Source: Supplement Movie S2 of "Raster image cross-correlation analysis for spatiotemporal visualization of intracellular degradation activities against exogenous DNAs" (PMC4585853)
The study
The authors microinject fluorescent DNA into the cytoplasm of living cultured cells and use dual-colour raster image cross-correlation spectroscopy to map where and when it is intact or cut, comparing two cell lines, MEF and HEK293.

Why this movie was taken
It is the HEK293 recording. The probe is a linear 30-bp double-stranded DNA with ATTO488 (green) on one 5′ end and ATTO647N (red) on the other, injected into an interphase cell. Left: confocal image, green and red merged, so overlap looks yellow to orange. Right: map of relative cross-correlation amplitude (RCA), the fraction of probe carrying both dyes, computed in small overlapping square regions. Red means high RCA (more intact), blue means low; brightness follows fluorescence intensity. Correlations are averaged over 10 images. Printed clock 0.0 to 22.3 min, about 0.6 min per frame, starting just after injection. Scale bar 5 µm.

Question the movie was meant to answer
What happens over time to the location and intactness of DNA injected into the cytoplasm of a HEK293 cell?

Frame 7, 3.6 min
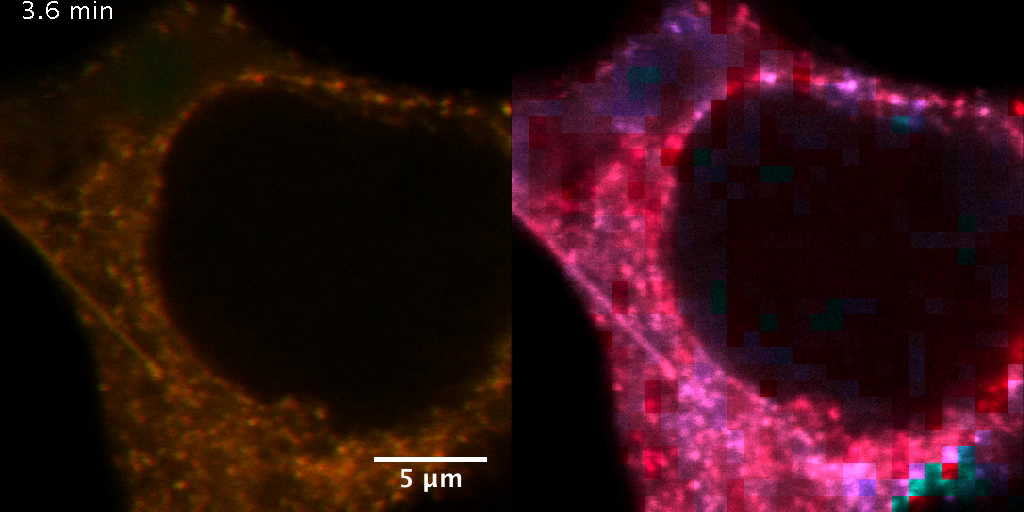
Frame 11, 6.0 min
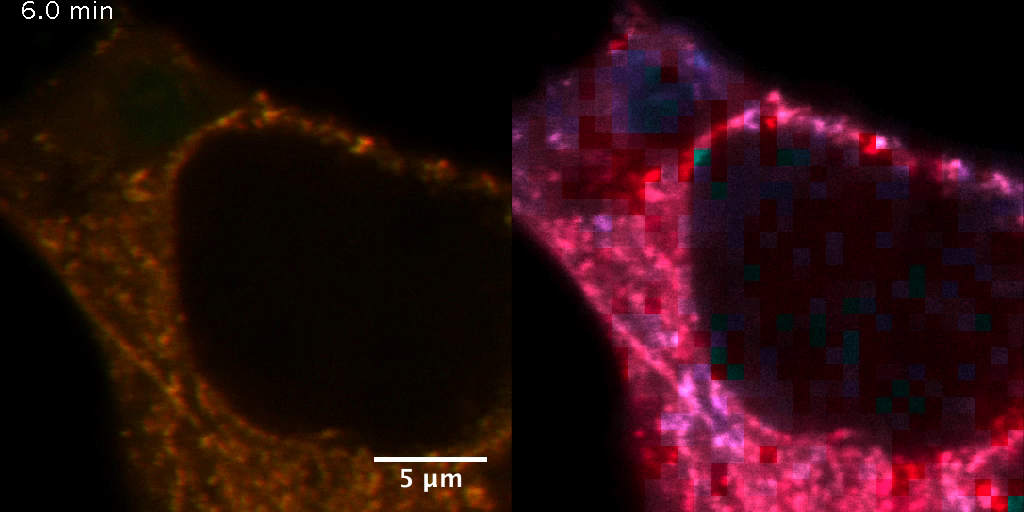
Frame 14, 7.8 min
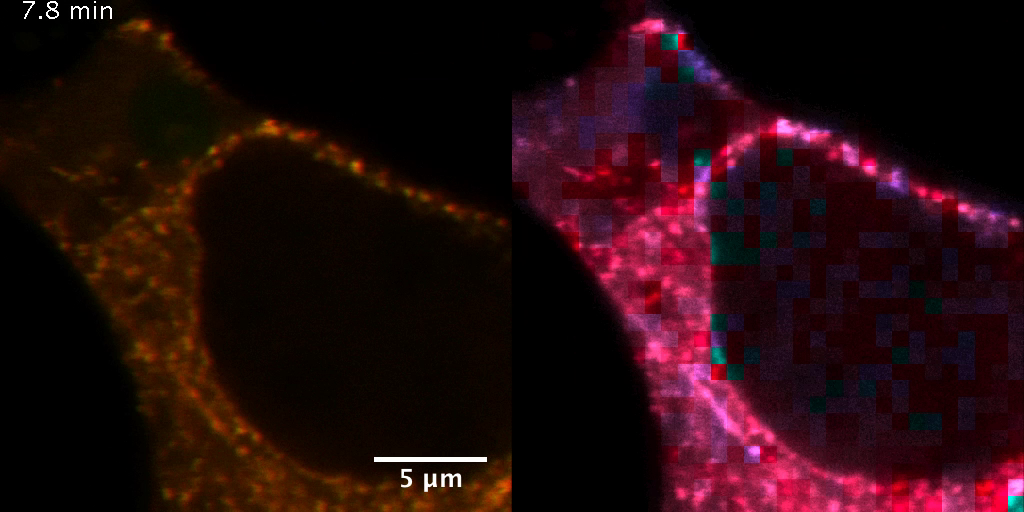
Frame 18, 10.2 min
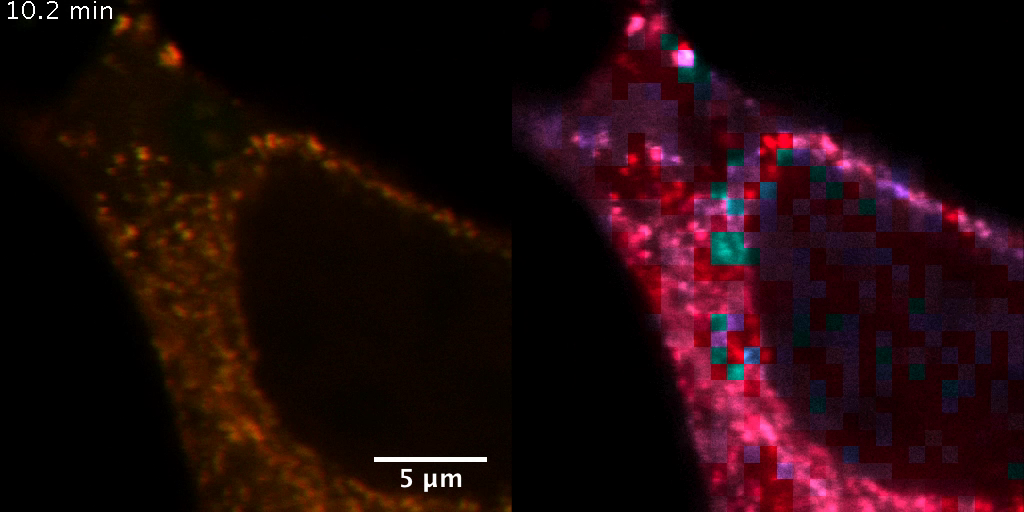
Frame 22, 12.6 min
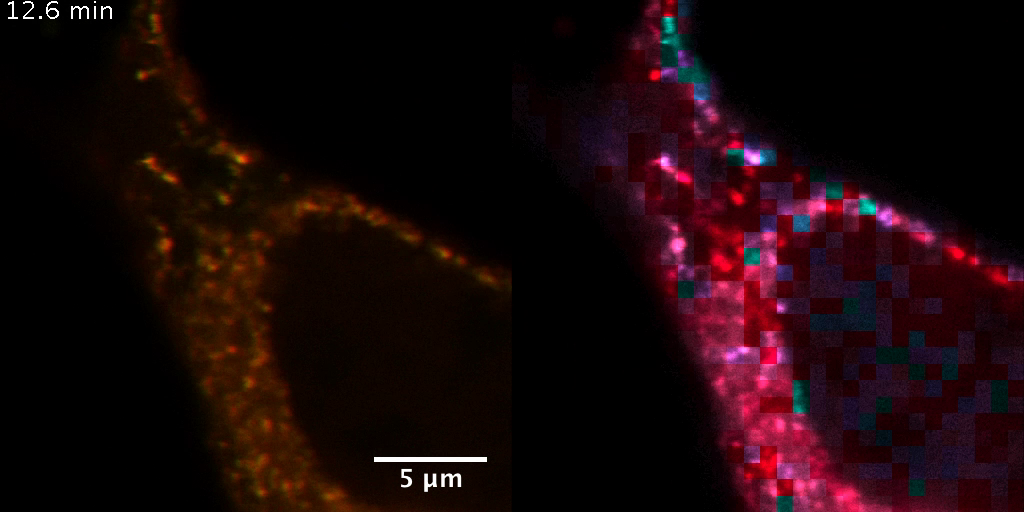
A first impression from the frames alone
Slow nuclear filling biased toward ATTO647N, with nucleoli excluded. Frames and note measurements: nuclear ATTO647N rises from about 6% to about 31% of cytoplasmic brightness by 18.7 min and then levels off, while ATTO488 gains much less after 3.6 min. Dark nucleolus-like areas argue against pure out-of-focus haze. Established knowledge: the intact 30-bp duplex carries both dyes and is small enough for nuclear pores in principle. Inference: most duplex is retained in the cytoplasm while an ATTO647N-bearing fragment or dye enters, so nuclear colour balance may report cutting more sensitively than the RCA map. ATTO488 bleaching could produce part of the bias.

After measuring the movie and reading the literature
Red DNA label outpaces green into the nucleus
In the one mouse cell filmed, the red label of an injected two-colour DNA filled the nucleus minutes before the green one, and in the one human HEK293 cell filmed, which the paper says showed no nuclear entry, the nucleus slowly filled and the later arrivals were mostly red.

First, what is missing: each cell type is one cell, and there is no dye swap, free-strand injection or nuclease-resistant duplex. The source of the red signal is therefore untested.

The paper states that DNA or fragments reached the nucleus only in MEF cells, and its HEK293 panels stop at 5.4 min. In the HEK movie, however, nuclear red rises from 6% to about 30% of the cytoplasmic level in 22 min, and green from 7% to about 21%. The increase slows without a clear plateau. Dark nucleoli emerge as the nucleus fills, which haze alone would not produce. Supplement Figures S3 and S4 also show a non-empty HEK nucleus; their position matches about 15 min of the movie, not the captioned 5.4 min (inference).

The HEK colour bias needs narrowing. Up to about 6 min the nucleus is neutral or slightly green-rich. Later it turns red, but cytoplasm also loses 28% of its green/red ratio, and dim pixels outside the nucleus become almost as red as the nucleus. I therefore measured nucleoplasm minus nucleolus in registered frames, with masks chosen by either colour. This difference is red-biased in 7 of 10 frame pairs, green/red 0.12-0.28 against about 0.4 outside; two pairs are indistinct and the earliest is opposite. So a red-biased nuclear pool in this cell is likely, not certain, and much of the visible shift is shared with other dim regions.

The MEF movie is clearer. Red floods the nucleus from 0.60 to 1.80 times cytoplasm in 1.2 min, while green reaches 0.93; green follows over several minutes and the nucleus turns yellow. Four of four nuclear boxes agree while early cytoplasmic colour is steady. Green bleaching, offset or haze cannot give a nuclear green rise after a red peak. The paper does not describe this order.

The simplest account is that molecules with red but no green label reach the nucleus. They could be cut ends, or unpaired red strand or dye in the injectate. The very fast MEF wave fits contamination; the slow HEK rise fits gradual release; a brightness change of a dye also remains possible. RCA is normalised to green particles, so red-only molecules do not enter it. Nuclear colour could thus complement RCA, but it is not shown to measure cutting.

Nuclear entry of DNA fragments is ordinary and proposed by this paper for MEF. What was not found in ten searches of open papers is the order of the two end labels, and the slow HEK filling that qualifies the paper's own statement.

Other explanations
(1) Unpaired red strand or free ATTO647N already in the injectate: ~0.35 as cause of the first MEF wave. For: nearly complete by 1.2 min; in solution only ~0.6-0.7 of either colour cross-correlates (Fig 2d read by eye; imperfect volume overlap also lowers this). Against: HEK red rises over ~20 min, though cytoplasmic retention could slow it.
(2) ATTO488 bleaching alone: ~0.1 overall, larger share in HEK. HEK cytoplasm G/R falls 28%. A nuclear pool bleaching faster than the cytoplasm is not excluded. In MEF green rises while red falls, the opposite.
(3) Haze, wider red focus, offset or display coding: ~0.25 as the main cause of HEK colour, ~0.05 for HEK filling. For: a check and drift of the cell. Against: registered nucleolar difference, which cancels offset; a tone curve is not fully excluded. MEF nuclear signals are bright and unsaturated.
(4) Intact duplex entry: predicts cytoplasm-like colour; contradicted in MEF early frames; fits HEK in the first ~5 min, where haze fits too.
(5) Brightness change of either dye on cutting or nuclear binding: ~0.15, cannot be tested with intensity alone.

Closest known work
Nearest: PMC4585853 (source, opened): same movies, nuclear fragment entry in MEF proposed. Left as new: the red-then-green order in its one MEF movie, and slow, later red-biased filling in its one HEK movie, against its 'only in MEF' statement.
PMC3995676 (passages opened): Cy3/Cy5 duplex microinjected into CHO cells, generally even signal, FRET largely kept; no ordered entry of the two dyes in the passages read. PMC5344492 (passages opened): dual-dye single-stranded RNA in HeLa, nuclear transport in bright cells, warns that degradation must be separated from unspecific effects; no dye-order time course in passages read. PMC4491651 (abstract only): DNA size and nuclear transfer measured by expression. Ten searches (20-22, 25, 26, 31-33, 35, 36) found no report of one end label entering before the other; the collection covers open papers only.

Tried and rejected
First segmentation leaked into background; discarded, redone in a check. Nucleolar test of a check unregistered; redone in a check. A check brightness match contaminated by a round green-rich body beside the HEK nucleus, excluded; its G/R is ~1, so dim green is detectable. Rejected: plateau at 18.7 min; 'red first' for HEK; bleaching as the sole cause in MEF. Saturation: none in the MEF nuclear box. The MEF green fit (tau ~7 min, half ~5 min on the fitted asymptote) is poorly constrained. After ~14 min MEF cytoplasm loses green (G/R 0.54 -> 0.22), so late MEF ratios are not used. Most of the HEK colour shift is shared with dim non-nuclear pixels, which counts against a purely nuclear effect.

